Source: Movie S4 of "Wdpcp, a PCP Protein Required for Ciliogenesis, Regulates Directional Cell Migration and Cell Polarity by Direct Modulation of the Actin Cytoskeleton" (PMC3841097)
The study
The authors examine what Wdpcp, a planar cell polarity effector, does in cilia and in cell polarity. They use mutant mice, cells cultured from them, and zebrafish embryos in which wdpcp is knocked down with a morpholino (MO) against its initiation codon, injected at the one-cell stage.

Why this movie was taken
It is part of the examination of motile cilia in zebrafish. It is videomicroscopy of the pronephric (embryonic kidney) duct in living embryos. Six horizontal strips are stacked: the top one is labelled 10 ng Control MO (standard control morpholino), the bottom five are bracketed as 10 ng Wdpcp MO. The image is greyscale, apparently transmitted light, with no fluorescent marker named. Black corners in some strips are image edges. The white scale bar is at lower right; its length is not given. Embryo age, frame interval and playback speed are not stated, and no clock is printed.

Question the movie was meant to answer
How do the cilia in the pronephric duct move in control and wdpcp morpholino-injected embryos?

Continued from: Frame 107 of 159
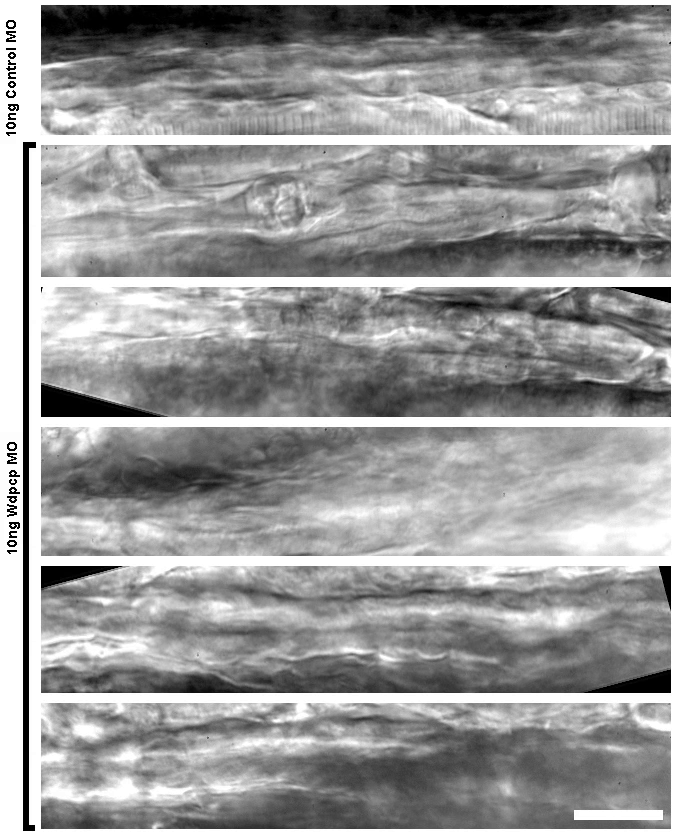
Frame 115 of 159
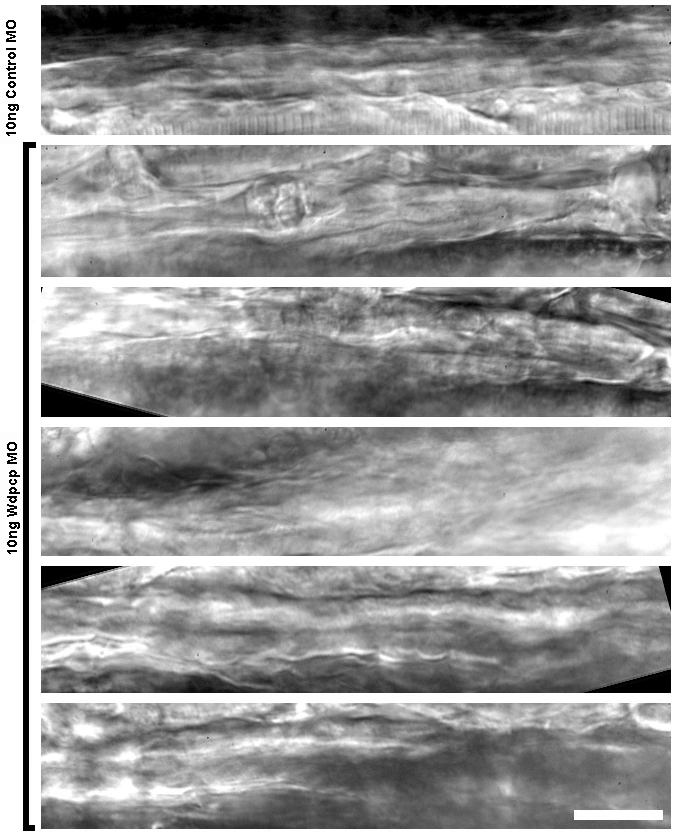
The third morphant's cilia swing through another stroke. The short thread is long at frames 108-109, shortens at 111-113 as its far half bends away, and at 114-115 a pale shaft slopes down into the lumen from it. This is the same sequence as at frames 72-75, so the splitting is a recurring phase of the beat. The near part of the thread stays fixed, as expected near an anchored base.

The fourth morphant's shaft finishes its sweep by about frame 110, and the control passes its bend near frames 108 and 115. Strokes this clear in two morphants show that knockdown left the axoneme able to bend. Partial knockdown could account for that: Wdpcp belongs to a complex needed for basal-body docking and delivery of intraflagellar transport proteins (PMC12673966), so cilia that had enough of it to form might then beat almost normally.

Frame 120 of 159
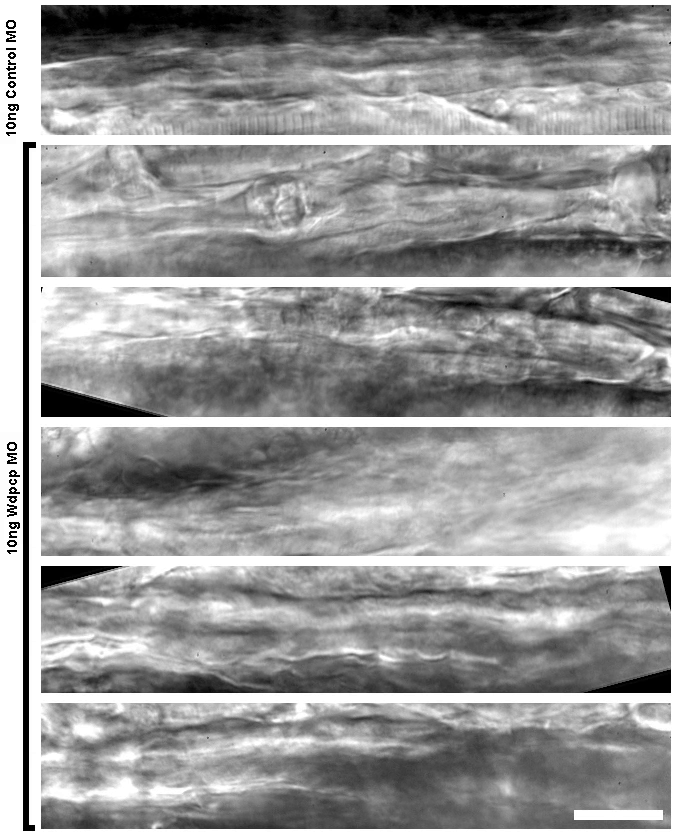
The third morphant's cilia recover and start over: the shaft slopes into the lumen at frames 116-117, the thread is long and straight again at 118-119, and at frame 120 its far half is already shortening with a dark bend beneath it. The time spent straight is short compared with the swing, so a few widely spaced views can easily miss the motion and make the tuft look static.

The second morphant's faint group passes its peak near frame 115 and has not yet returned to it, in keeping with its 8-9 frame cycle. The fourth morphant's sweep falls due again near frame 117 and is only weakly visible, so its stroke still lies partly out of view or has become smaller. The walls in all of these ducts hold still. Cilia in both the control and the morphants are therefore active here, and the open issue is how well they are coordinated, not whether they move.

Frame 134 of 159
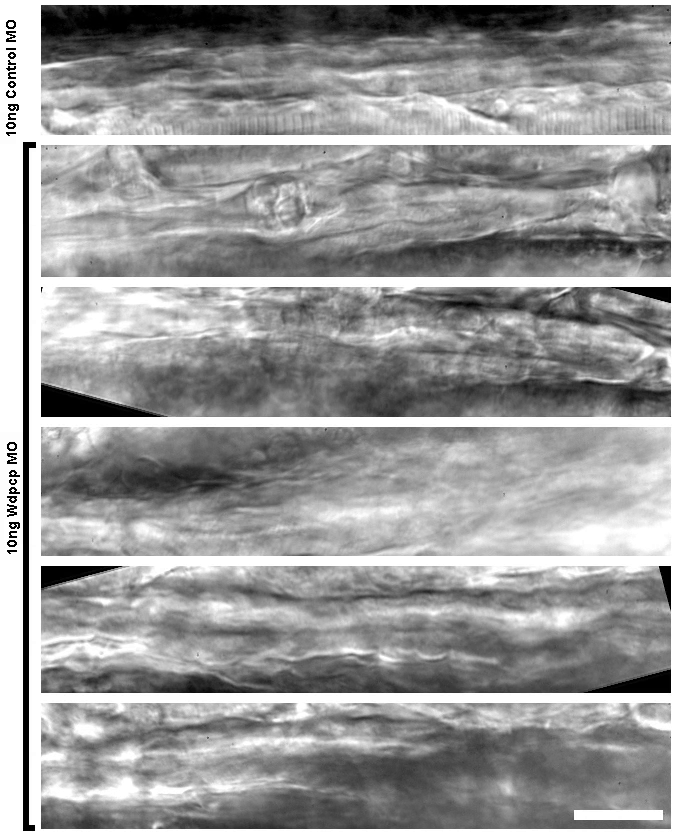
Cilia are beating in all six embryos, and this longer stretch is enough to compare their pace. The control's strongest group passes its bend near frames 123 and 130 and the fifth morphant's near 121 and 127, both about 7 frames apart. The first morphant's group beside the rounded body does so near 121, 128 and 134. The second morphant's faint group takes about 9 frames (123 and 132), the third's thread group 8-9 (121 and 129), and the fourth's slow shaft comes round once, near 128.

The spread overlaps the control at its fast end and extends to slower beats. Knockdown therefore does not give one uniform rhythm, and a slowing in some groups is possible. It cannot be claimed, because there is a single control embryo, the control itself varies between about 7 and 8 frames among its groups, and a shared frame rate is assumed. The rounded body stays still while cilia move alongside it, so it does not stop beating there.

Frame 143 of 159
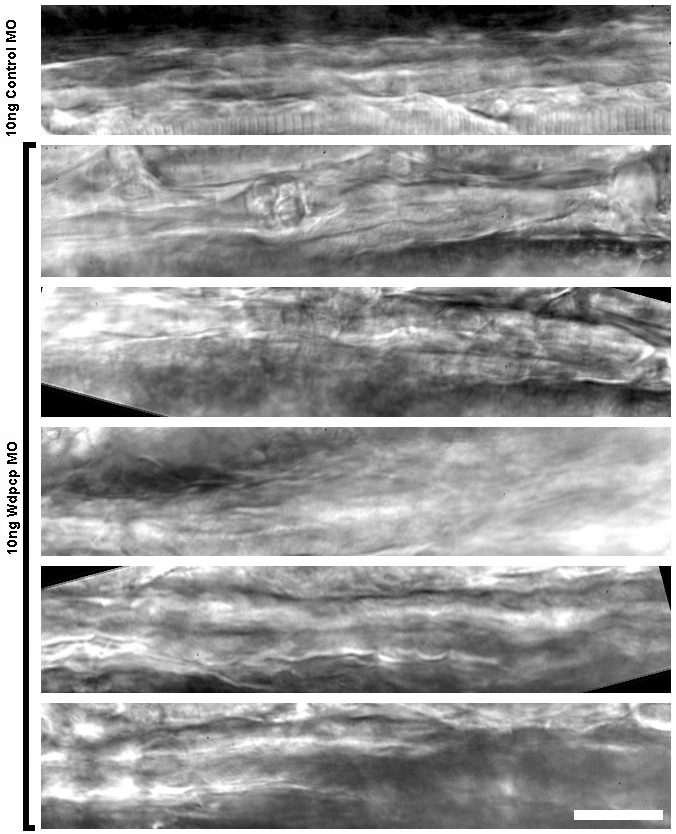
The cilia's bends travel the same way along the duct in the control and in the clearest groups of the first, third, fourth and fifth morphants. In the control each bend runs on with about 0.4-0.45 of a scale bar between successive bends. In the first morphant the spacing is similar, and in the fourth and fifth it is longer, about 0.7. The second morphant's motion is too faint to say. In other zebrafish work these cilia beat toward the cloaca (PMC3771994); here the head and tail ends are not marked, so I can say only that the directions agree if the strips are mounted the same way round.

A shared direction would mean that ciliary orientation, the feature planar polarity sets, survives the knockdown in these groups. In this stretch the control passes its bend near frames 137 and 144, the fifth morphant's near 135 and 143, and the third's thread group and the fourth's shaft both near 138.

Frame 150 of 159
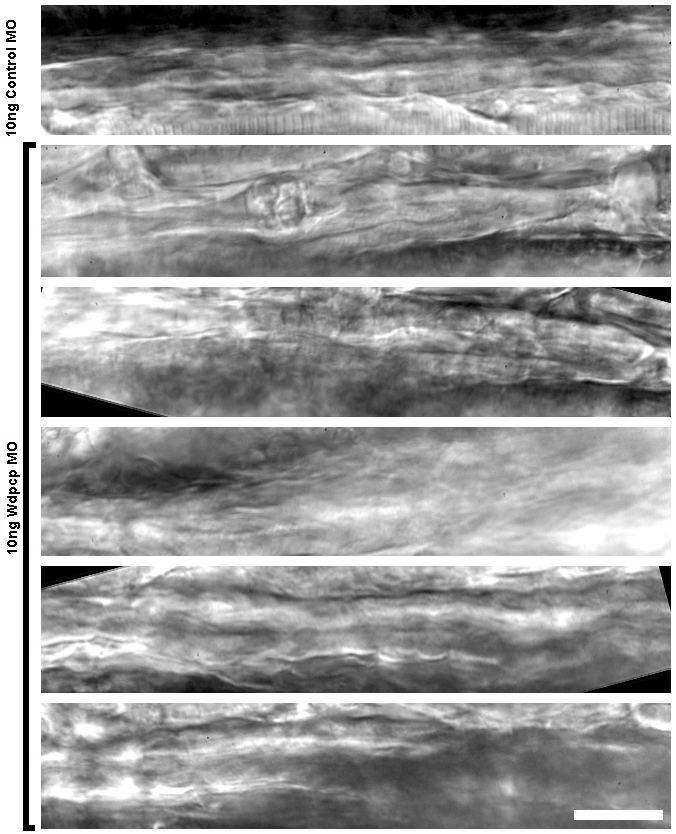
The fourth morphant's cilia begin another strong sweep after a quiet phase. No shaft is visible in its lumen at frames 145-148; a slanting line emerges at 149 and by 150 stretches across the dark space as a pale shaft with a dark edge. Its stroke is again easy to see, after the fainter ones from about frame 95, and it has kept close to its 11-frame cycle. The earlier fading was therefore temporary and not a failing cilium.

The control passes its bend near frame 144 and is approaching the next by 150, and the fifth morphant does so at 150. The third morphant's thread group swings near frame 147, which is why the thread looks less distinct there. All of these movements occur in the lumen between still walls, so dynein-driven beating remains the best explanation in control and morphants alike.

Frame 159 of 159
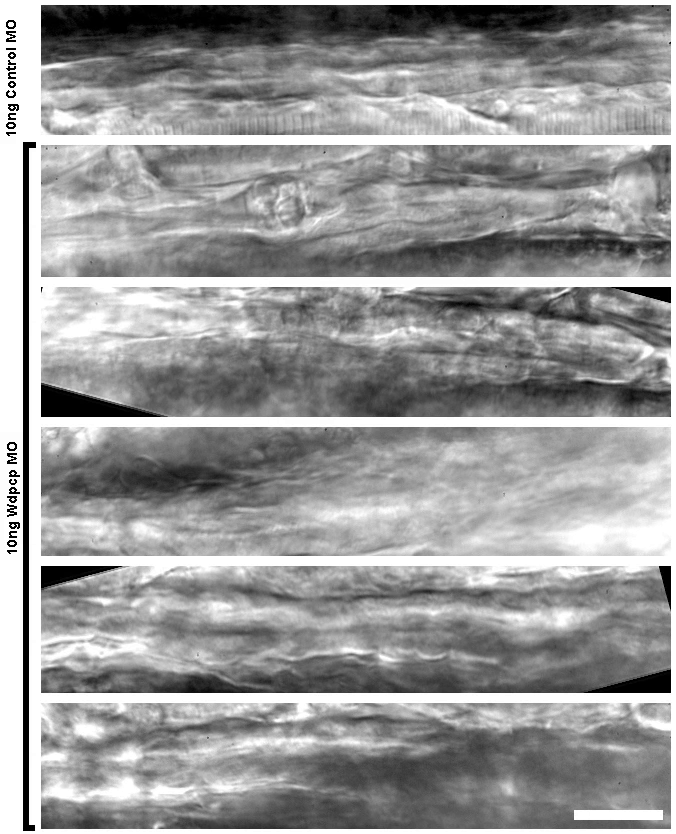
The cilia are still beating in the control and in the morphants as the movie ends. The fourth morphant's shaft completes its sweep at frames 151-153 and has left the focal plane by 155, where it rests to the end. The control's bend passes near frames 151 and 158, the fifth morphant's near 157, and the third morphant's thread group near 156. The second morphant's faint group passes its peak near 157 too. The wavy borders beside the fourth morphant's cilium keep their curves, as walls or folds would.

Over the whole recording the control's strongest group completes about 21 beats and the fourth morphant's about 14, with no sign of tiring. Wdpcp knockdown therefore does not stop pronephric cilia in these embryos. A modest change in rate, in the number of beating cells or in coordination cannot be excluded: one control is too few, knockdown may be partial, and fluid flow is not visible.

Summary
The pronephric duct is an epithelial tube that carries filtrate to the cloaca, helped by motile cilia bent by axonemal dynein. No clock or frame interval is given, so times are in frames. From frame 1 to 159 cilia beat in the lumen of the control and of all five morphants, while duct walls, striated tissue and the first morphant's rounded body hold still. The control's strongest group arches and flattens about every 7.3 frames, some 21 times, and its bends travel along the duct about 0.45 of a scale bar apart. The third morphant's thread below the dark patch is part of a tuft that swings about every 9 frames (72-80, 108-119). The fourth morphant's shaft sweeps the lumen about every 11 frames (83-87, 149-153). The fifth keeps nearly the control's pace. The first beats less regularly and the second only faintly.

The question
Cilia move in a travelling, rhythmic beat in the control, and they still beat after wdpcp knockdown. Beat periods are about 7-8 frames in the control's groups, 6-8 in the first morphant, 7-9 in the second, 8-9 in the third's clearest groups, 11 in the fourth's and 7-8 in the fifth's clearest groups. Bends run the same way along the strip in the control and in the clearest groups of the first, third, fourth and fifth morphants. Motility is therefore not lost, and local coordination is kept in at least the fifth morphant. Slower beating in some groups is possible but not established: there is one control, residual Wdpcp is likely to vary, a shared frame rate is assumed, and undersampling of faster beats cannot be formally excluded. Flow is not visible. Knockdown of other ciliopathy genes can greatly reduce pronephric motility (PMC3771994), which these embryos do not show.

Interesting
First, the control's two strong groups beat at about 7.4 and 6.9 frames and slip by a whole cycle during the movie. Cilia are probably coupled within a tuft or between neighbours but not along the whole duct. Confidence is high for the slip and low for the cause; calibrated high-speed imaging of several control embryos would test it.

Second, the fourth morphant's group takes about 11 frames per beat, half as long again as the control's. Knockdown, temperature or embryo condition could explain it. Calibrated recordings of many controls, wdpcp mutants and mRNA-rescued embryos would decide.

Third, beating covers about three quarters of the control strip but only about a tenth to a third of each morphant strip. Fewer beating cells is one reading; differences in focal plane and contrast are at least as likely. Acetylated-tubulin staining of the same ducts, with optical sections, would count the cilia, and injected fluorescent dextran would show whether filtrate still clears.

